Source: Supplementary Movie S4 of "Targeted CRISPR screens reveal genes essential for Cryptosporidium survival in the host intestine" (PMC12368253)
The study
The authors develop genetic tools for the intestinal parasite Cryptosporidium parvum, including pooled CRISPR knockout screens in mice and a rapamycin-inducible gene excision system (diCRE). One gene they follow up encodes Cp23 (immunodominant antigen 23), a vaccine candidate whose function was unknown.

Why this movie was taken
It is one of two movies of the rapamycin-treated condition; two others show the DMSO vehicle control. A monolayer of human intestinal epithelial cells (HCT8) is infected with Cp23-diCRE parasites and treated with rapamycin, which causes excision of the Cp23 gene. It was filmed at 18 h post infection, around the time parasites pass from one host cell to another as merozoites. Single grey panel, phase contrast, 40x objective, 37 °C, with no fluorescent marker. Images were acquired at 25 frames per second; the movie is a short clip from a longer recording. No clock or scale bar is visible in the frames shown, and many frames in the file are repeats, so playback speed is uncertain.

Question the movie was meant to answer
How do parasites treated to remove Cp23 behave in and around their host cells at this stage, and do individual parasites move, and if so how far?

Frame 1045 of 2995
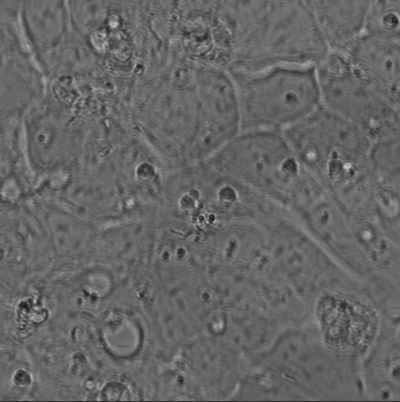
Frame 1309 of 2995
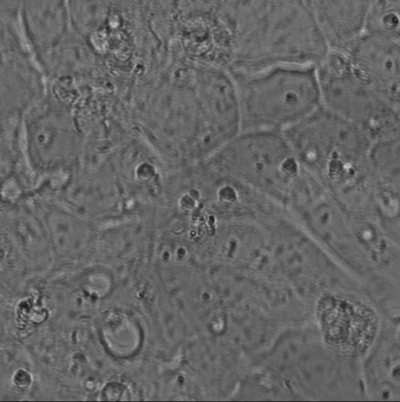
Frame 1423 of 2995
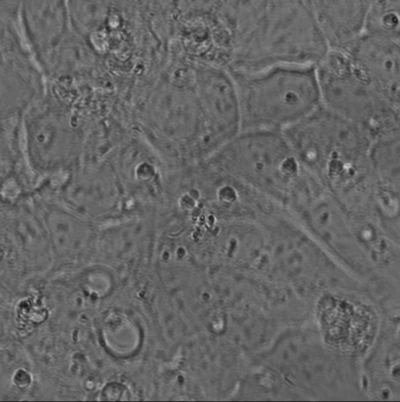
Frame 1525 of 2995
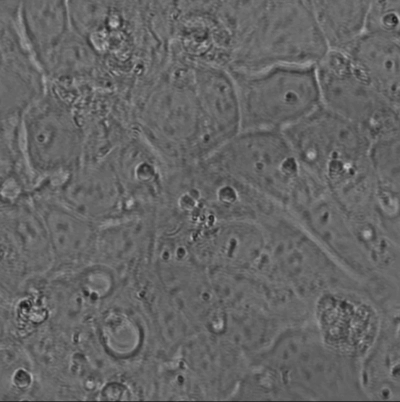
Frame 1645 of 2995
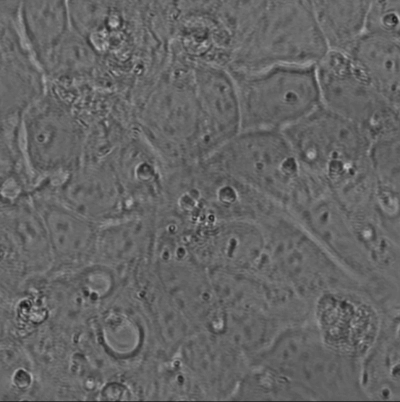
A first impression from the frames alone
Merozoites left in the knot behave as two groups: a nearly fixed row seen end-on and a loose, jostling lower group. Two, then three compact bright-rimmed bodies stay in almost the same places beside the intact meronts from about frame 1025. They look like an evenly spaced row around 1452-1747. Bodies along the lower edge lengthen, tip, blur and regroup throughout. If both groups were simply failing to glide, both should wander. A fixed row suggests that some merozoites stand upright with one end still held, perhaps at a residual body or at the old attachment site on the host cell. Clustering could then combine two causes: incomplete detachment for some merozoites and poor gliding for the rest. The fixed bodies could also be residual material.

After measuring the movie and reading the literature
Leftover bodies at a burst parasite site
After one parasite cluster burst, two bodies stayed almost still where it had been while others jostled just below, but a third 'fixed' body was there before the burst and still leftovers also appear in both untreated control movies.

The deciding test cannot be run: no marker shows which bodies are merozoites or which end, if any, is held. The mechanism is therefore untested, and what follows rests on one opened meront in this movie and one in each of three others.

After opening, merozoites should detach and glide away. The first reader saw a fixed upper row of three and a restless lower group, and proposed tethering for the first and poor gliding for the second.

Two of the three row bodies hold up. Middle and right are absent before opening and then stay within the old meront outline. The third does not: the left body lies outside the closed meront from the first frame and its patch still matches the pre-opening image at 0.84-0.92.

With pre-existing marks removed and equal time windows, upper bodies scatter by about 0.4 pixel and lower ones by 1.0-1.25. The direction held in six of six detection settings, but p was below 0.05 in only four. Other measures weaken the split: raw frame-to-frame change is equal in both groups, the middle body's long-lag persistence (0.52) barely exceeds the lower group's (0.43-0.49), and each group contains exceptions.

The right body goes from round to elongated to ringed to tilted while its centre moves two or three pixels. That suits a short rod changing tilt, whether tethered or merely unable to glide. No end was shown to be fixed.

The other movies speak against a Cp23-specific reading. Still leftovers inside the old outline appear in two of two DMSO movies. The still-inside, mobile-outside split appears in DMSO S1, is untestable in DMSO S2, where nothing outside remains to track, and is absent in rapamycin S3 in six of six settings. It is thus in one of two movies per condition. My first draft said it was seen only in this movie; that was wrong. The S1 match is imperfect, because its still objects are small dots that may be debris.

The paper reports egress without onward movement, and 3-5 gliders per control meront against mostly none with rapamycin. Neither Fig. 4 nor Supplementary Fig. 6 shows subgroups or tethers. With eight nuclei in a type I meront, some control merozoites probably also do not glide (inference). Among other parasites, Toxoplasma joined through a residual body is the nearest precedent.

My reading, about 70%: ordinary leftovers with uneven freedom to move, made to look like an even row by a background mark. Tethering is possible, about one in twelve, and would be a feature of egress and not of Cp23 loss.

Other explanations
1) Some merozoites tethered at one end (first reader; about 10%). For: the right body tilts with little displacement inside the old outline. Against: no tether seen; no fixed end shown (its dark end moves from about y 218 to 214 late on); still leftovers in 2 of 2 DMSO movies and no split in rapamycin S3, so no link with Cp23 loss. The required test (apical, membrane and residual-body markers, 3D) cannot be run here.
2) Middle and/or right are residual body, vacuole or host-cell remnant (about 15%; possible for the middle alone). For: compact, in the outline, still; DMSO S1 leaves small still dots. Against for the right: it elongates and tilts.
3) Wholly artefact of background, focus or blob linking (about 5%). For: the left body and a lower mark predate opening; raw step change equal; significance depends on the detection setting. Against: middle and right are absent before opening; direction is the same in 6 of 6 settings. Focus was not independently controlled, because there is one plane.
4) All are equally non-gliding, and crowding or contact sets the spread: overlaps the best reading and cannot be separated from it.

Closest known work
Nearest: PMC12368253 (source, opened): same movies, merozoites egress without gliding on. What is left as new is only that, in this one event, the leftovers differ in how far they wander; this is not Cp23-specific in the movies.
PMC5477499 (opened, passages): Toxoplasma joined at the basal pole through a residual body, which the authors say must collapse at egress. Same tether idea; different parasite, intravacuolar, EM evidence.
PMC5473411 (opened, passages): Toxoplasma mic2 knockout; about 60% cannot start gliding, others can. Mixed behaviour, no tether.
PMC9015140 (opened, passages): live C. parvum cycle, 8-nucleus meronts; no leftovers described in what was returned.
PMC3323635 (opened, passages): Babesia merozoite egress and gliding; no fixed row in what was returned.
PMC4581633 (opened, passages): Cryptosporidium feeder organelle joins parasite to host, a possible anchor; nothing returned on merozoites after egress.
PMC6030552 (opened; keywords dispers, cluster, clump, residual body gave no match).

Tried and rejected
Drift or repeated frames as cause: rejected. Three-body row: rejected, left body predates opening. Uniformly mobile lower group: rejected, it contains still spots. Raw frame difference as separator: failed, equal in both. Long-lag correlation: separates the right body, hardly the middle. First sd comparison (0.69 against 1.40 px) included background marks; replaced by a check. My earlier statement that the two-group split is seen only in this movie was wrong: DMSO S1 shows it and rapamycin S3 does not. Fixed pivot end by shape moments: inconclusive, neighbours merge. Other-movie crops in a check were off-centre; redone in a check. Literature searches found no post-egress tethering in Cryptosporidium; the search covers titles and abstracts only.

